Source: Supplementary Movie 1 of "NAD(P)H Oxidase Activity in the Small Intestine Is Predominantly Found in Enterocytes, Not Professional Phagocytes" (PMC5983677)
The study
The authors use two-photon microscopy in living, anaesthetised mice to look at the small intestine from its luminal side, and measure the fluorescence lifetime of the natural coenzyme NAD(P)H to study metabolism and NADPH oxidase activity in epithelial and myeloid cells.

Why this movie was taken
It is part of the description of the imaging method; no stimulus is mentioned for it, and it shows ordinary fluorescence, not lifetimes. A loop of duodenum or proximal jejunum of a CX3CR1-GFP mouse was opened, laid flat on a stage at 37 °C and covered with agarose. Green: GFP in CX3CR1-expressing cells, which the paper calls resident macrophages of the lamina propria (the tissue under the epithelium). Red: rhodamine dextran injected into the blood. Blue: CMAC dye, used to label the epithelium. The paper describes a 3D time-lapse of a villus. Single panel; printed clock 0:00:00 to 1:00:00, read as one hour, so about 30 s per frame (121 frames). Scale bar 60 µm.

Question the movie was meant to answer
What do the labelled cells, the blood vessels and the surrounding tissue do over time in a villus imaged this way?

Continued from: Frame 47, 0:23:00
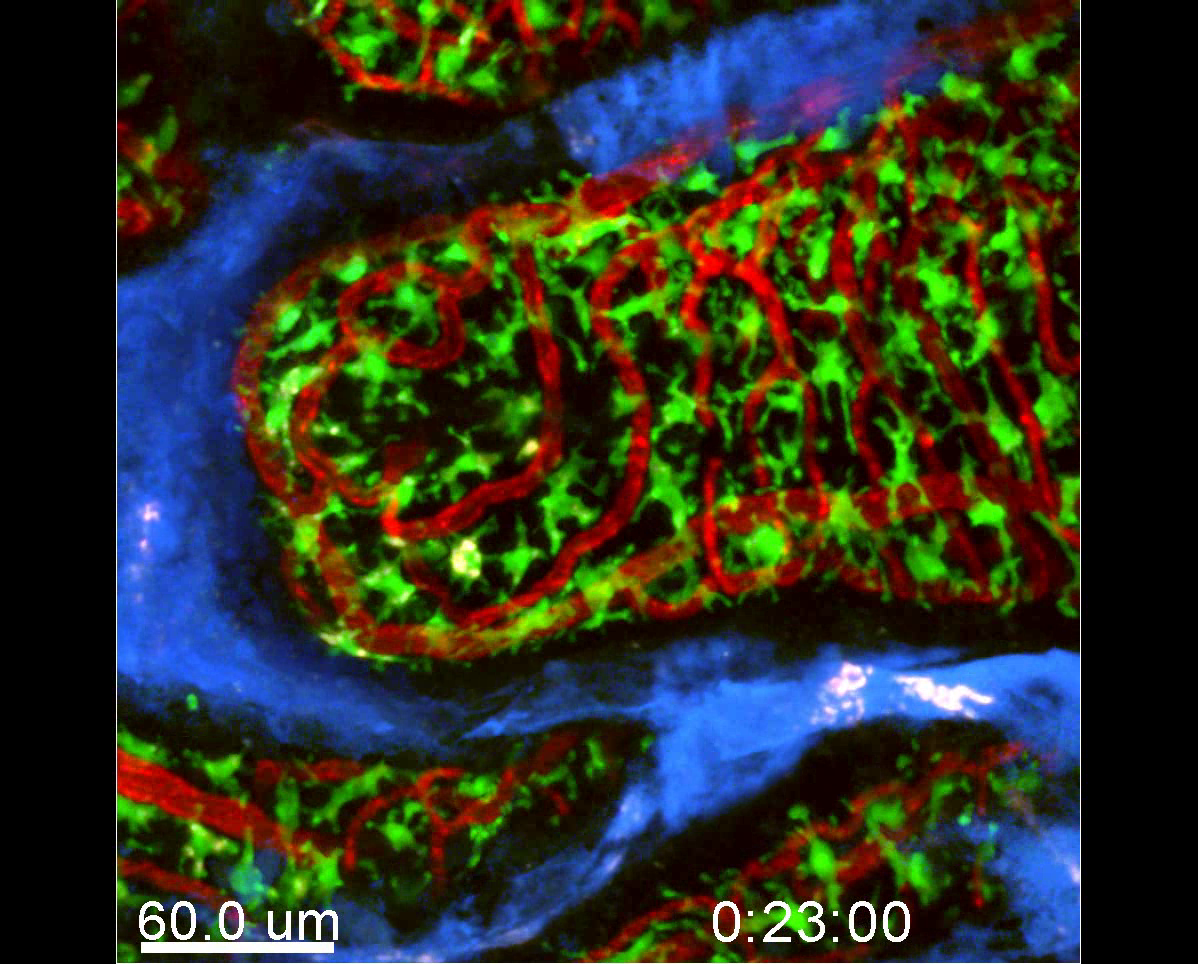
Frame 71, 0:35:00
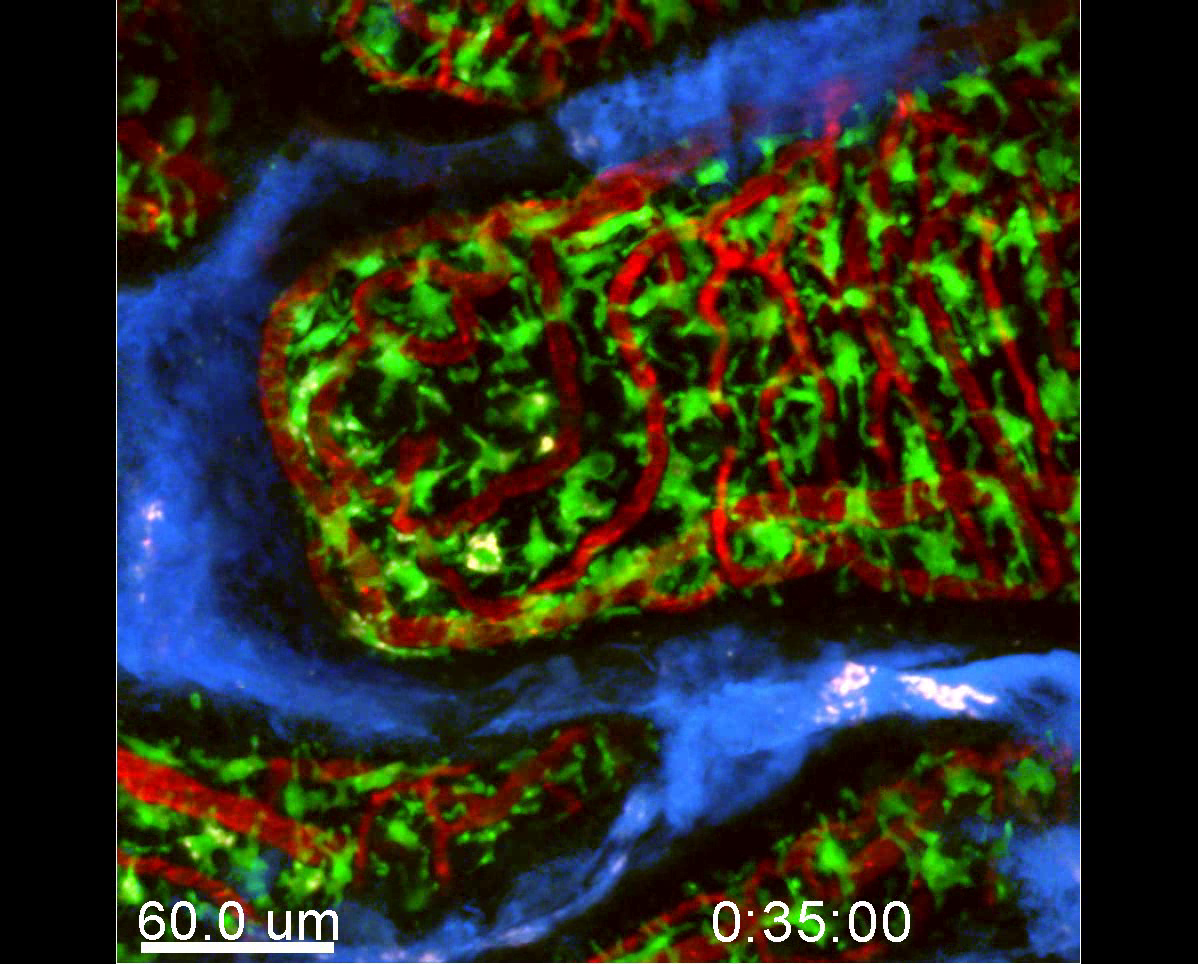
One capillary is changing its blood content without closing. From about 34 minutes, dextran dims along the crossing capillary nearest the tip loops, and by 35 minutes most of its length is dark. The vessel stays about as wide, while the next capillary and the macrophages between them remain clear, so a depth change is unlikely. Packed red cells, which exclude dextran, have probably replaced plasma as flow slowed or was redistributed; a stall cannot be confirmed.

A macrophage between these two capillaries works its edge while its body stays put. One lobe curves into a cup around 30:30–31, closes to a ring about 7 µm across at 31:30 and fills or vanishes by 32; at 35 minutes it shows a ring about 8 µm across. This resembles a macropinocytic or phagocytic cup, though the 4-minute depth wobble may affect when it is seen.

The outer margin of the tip lies about 8 µm nearer the base than at 23 minutes, structures inside it about 5 µm and basal tissue about 3 µm. Neighbouring villi have also shifted that way while the luminal CMAC material moves about 1 µm, so gut-wall movement probably contributes more than villus shortening. The granule-bearing macrophage keeps pale granules around a GFP-bright centre. The stroma shows no dextran haze.

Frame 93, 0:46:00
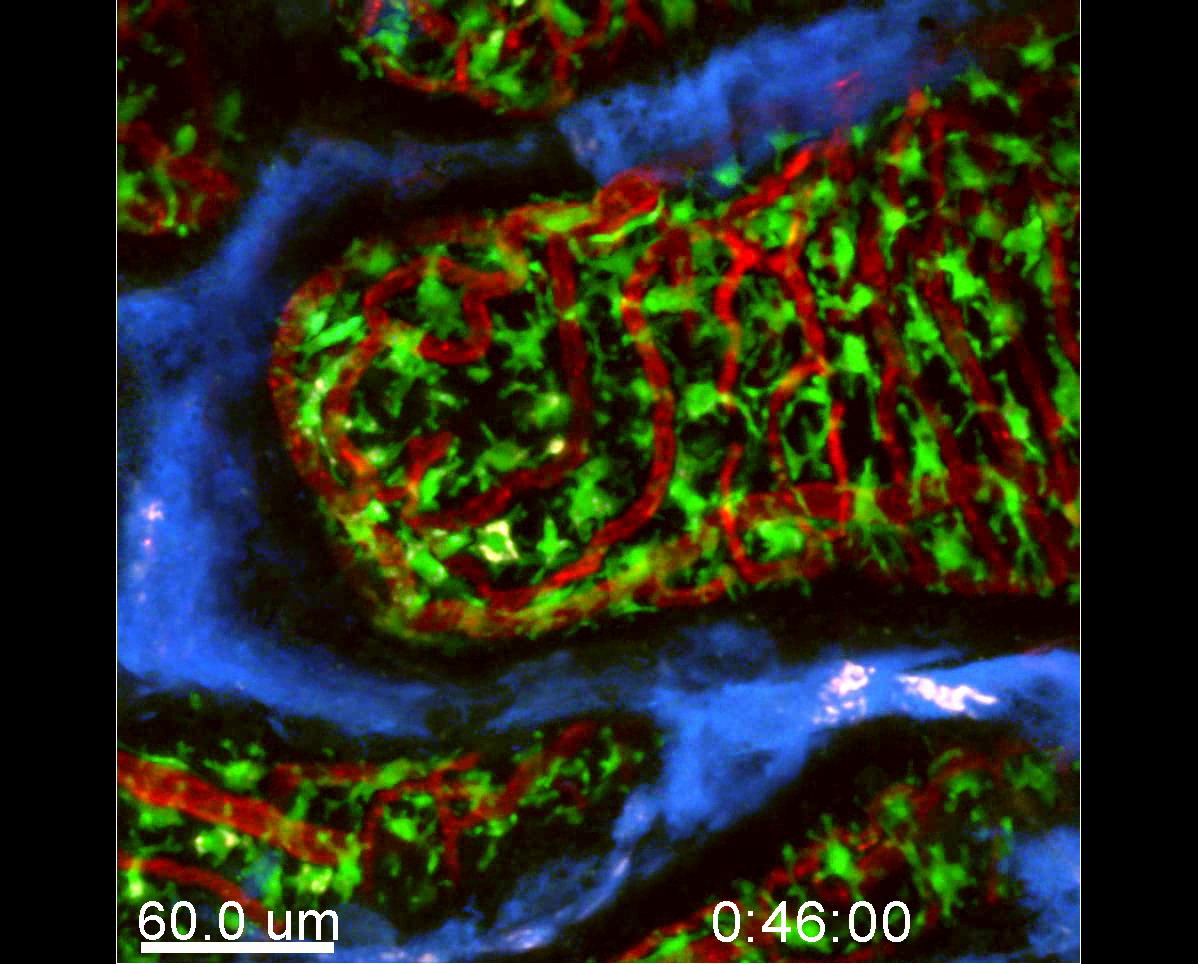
The dimmed capillary nearest the tip loops was not permanently stalled: its blood content is fluctuating. Dextran is back along much of it by 36:30–37 minutes, breaks into bright flecks in its upper limb around 44:30, then fades again from 45 to about 46 minutes while the neighbouring capillary changes little. The vessel keeps its course, so plasma-rich and red-cell-rich blood probably alternate in it as flow is redistributed; local depth shifts may add to this.

The macrophages still hold their places beside the same vessels. The ring formed by one macrophage at 35 minutes shrinks to about 6 µm and thickens at 35:30, and is gone by 36, as a closing macropinocytic or phagocytic cup would do; whether it took anything in cannot be seen. The granule-bearing cell keeps its pale granules around a GFP-bright centre, now drawn into angular bands.

The tip and the mid-villus both lie about 3–4 µm nearer the base, and basal tissue 2–3 µm, so most of this is displacement of the whole villus with little shortening. The marginal vessel on one flank now appears as a rounded profile, consistent with a new tilt. The stroma remains free of dextran haze.

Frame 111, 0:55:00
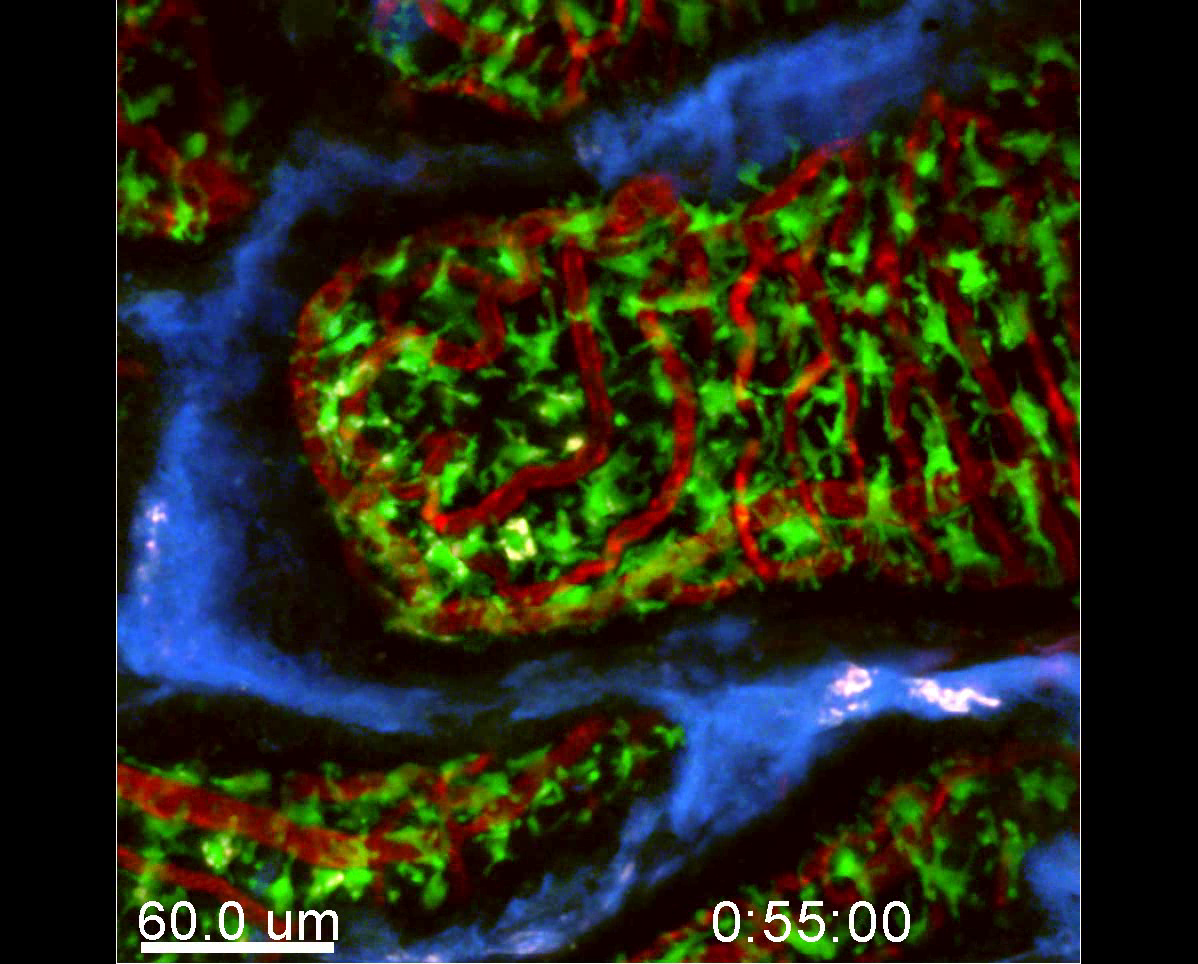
The villus is displaced again, and its vessels stay perfused. The tip's outer margin holds within about 4 µm of its 46-minute position until 54 minutes, then slips further toward the base, ending 6–7 µm away; structures inside it move about 4–6 µm and the base 3–4 µm, so shortening or tilt is a small part. The luminal CMAC material hardly shifts. A slender GFP-bearing process beside the rounded marginal vessel disappears during the late slip while other processes emerge along that flank, so a new depth explains this better than rapid remodelling.

The fluctuating capillary nearest the tip loops carries short dextran-bright stretches at 51 and 53 minutes. Between them, around 52 minutes, dextran outlines a dark core, probably red cells travelling centrally within a plasma sleeve. By 55 minutes dextran still fills its lower limb, further evidence against a lasting stall.

The pale rim of the granule-bearing macrophage is opening into two opposed clusters from about 51 minutes, while its neighbours travel with it rather than migrating. A faint dextran band is brightening beside the basal flank, outside the epithelium-high dark band; a vessel entering the imaged depth or leakage could cause it. The stroma itself shows no dextran haze.

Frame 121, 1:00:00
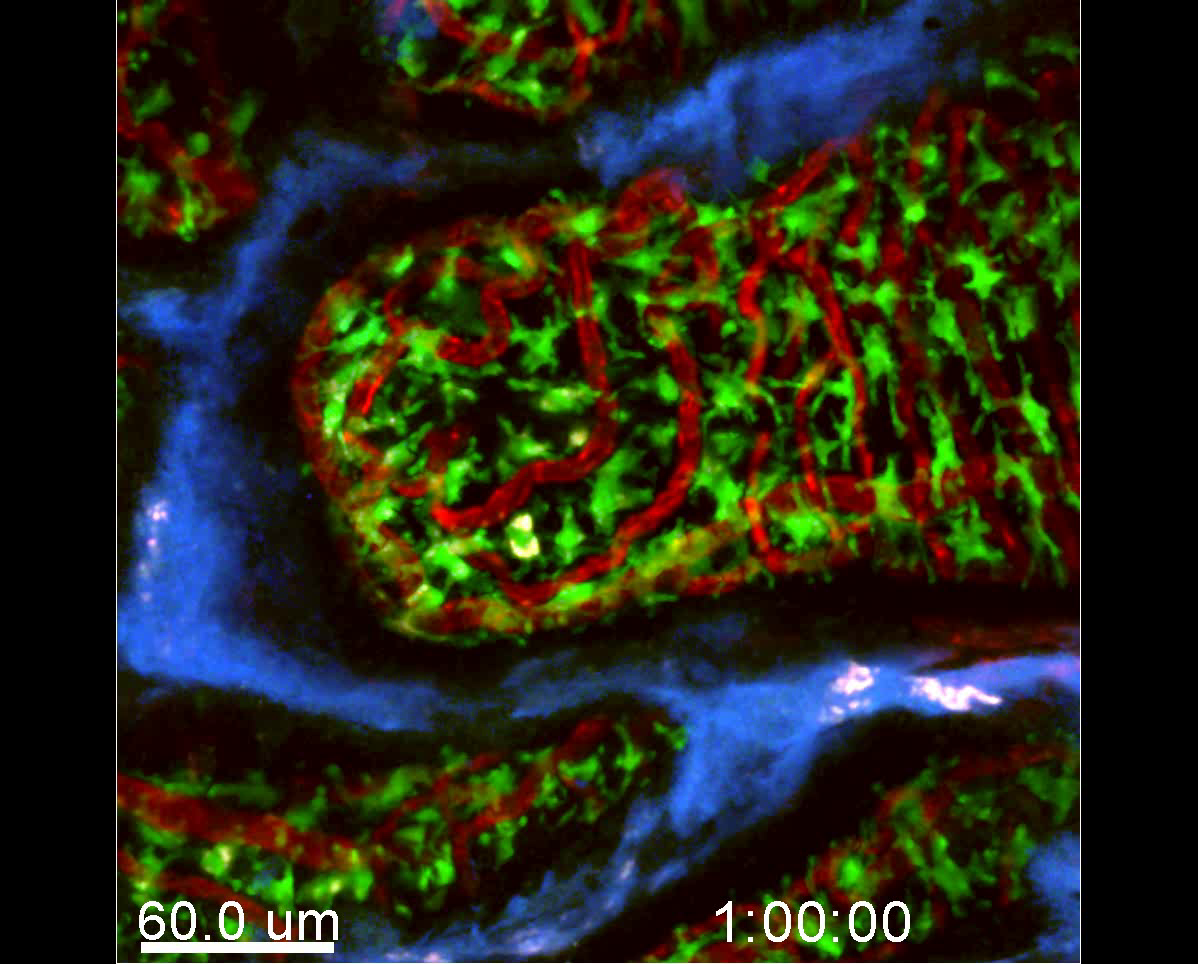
Blood at a mid-villus capillary fork is being shared out unevenly between its branches. Dextran brightens the trunk above the fork by 56 minutes while the oblique side branch dims. By 58:30 the side branch is bright again and the trunk dimmer, and at 60 minutes both carry tracer. The walls and the adjoining macrophages stay in place, so changing proportions of plasma and red cells probably account for this, as unequal partitioning does at forks in other microvessels (PMC4552763). In the capillary nearest the tip loops, dextran again lines a dark core, supporting flowing red cells.

Most of the villus slips 1–2 µm toward the base between 58 and 59 minutes and hardly moves along its axis in the last minute. The granule-bearing macrophage's pale material, already in two opposed clusters at 55 minutes, separates a little further into a narrow, two-lobed profile; a tilt may explain it as well as remodelling.

The dextran band beside the basal flank keeps brightening until about 58 minutes, then holds. It lies outside the epithelium-high dark band, next to luminal CMAC material. A vessel entering the imaged depth is possible, but leakage toward the lumen cannot be excluded.

After an hour the macrophages remain resident, and the stroma between capillaries still shows no dextran haze.

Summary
The villus pairs absorptive epithelium with a lamina propria in which capillaries carry blood and CX3CR1-GFP macrophages survey the tissue. Over the hour this stroma kept its architecture while the tissue moved. Two movements overlap. A nearly steady creep carried structures inside the tip and mid-villus about 20–26 µm toward the base and basal tissue about 15–19 µm, while the tip's outer margin retreated over 30 µm; most of the change is therefore displacement, with slight shortening or tilt. Neighbouring villi shifted too, but the luminal CMAC material only about 5 µm, which points to gut-wall movement or settling. A 4-minute wobble of about 1 µm, with a change of imaged depth, affected everything, lumen included.

Macrophages travelled with their capillaries and changed processes rather than migrating. One repeatedly formed a cup or ring, and a granule-bearing cell drew its granules into a rim that later opened. Vessels kept their dextran, though its pattern fluctuated throughout. The stroma showed no dextran haze, but a dextran band brightened beside the basal flank after about 45 minutes.

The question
The movie answers this partly. It shows clearly that macrophages keep their neighbours and branched form for an hour (0, 15, 46 and 60 minutes), as expected of sessile perivascular CX3CR1 macrophages (PMC7067862), and that capillary walls hold dextran without stromal haze. Changing dextran patterns (9–10, 34–37, 45–47, 51–53 and 55–60 minutes) support continuing flow, but 30 s sampling cannot give its speed or direction. Depth changes with every movement, so small process movements are hard to separate from tilt. The epithelium is poorly answered: CMAC resolves no cell outlines and labels much material that looks luminal. The widening dark band at the tip may be unlabelled epithelium, a lumen gap or both. Leakage at the basal flank is not excluded.

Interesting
1. The preparation has a slow, very regular rhythm, with a period close to 3.9 minutes for the whole hour. It appears in the positions of villi and luminal material, in the CMAC over adjacent villi and in marginal-vessel dextran; the CMAC part weakens as that material withdraws. Its regularity and its presence in the lumen suit a heating or stage cycle, or breathing sampled too slowly, better than villus muscle, though gut-wall contraction is not excluded. Confidence is high for the rhythm and low for its cause. Faster imaging with breathing and stage temperature recorded, with and without a muscle relaxant, would test it.

2. One macrophage makes a cup that closes to a 6–8 µm ring and is gone within about a minute, at 30:30–32 and again at 35–36 minutes. This could be macropinocytosis or phagocytosis, but the spacing is close to the depth rhythm. Confidence is moderate for the shape change and low for uptake. Fast depth stacks with a luminal or blood tracer would test it.

3. One macrophage rearranges its granules: partly around a GFP-bright centre at first, a nearly closed rim at 23 minutes, then two lobes from about 51–55 minutes. Their total area falls by only about a tenth, and they register in all three channels, so moving autofluorescent lysosomes are likelier than digestion of dextran. Confidence is moderate. Depth stacks with a lysosome dye and emission spectra would help.

4. Individual capillaries alternate between dextran-rich and dextran-poor content, with a dark core at 52 and 60 minutes. One loses about a fifth to a quarter of its signal for a minute or two at 9–10, 34–36 and 45–46 minutes, and these dips do not generally follow the depth rhythm. Red-cell distribution probably varies between branches. Confidence is moderate. Fast line scans with labelled red cells would measure it.

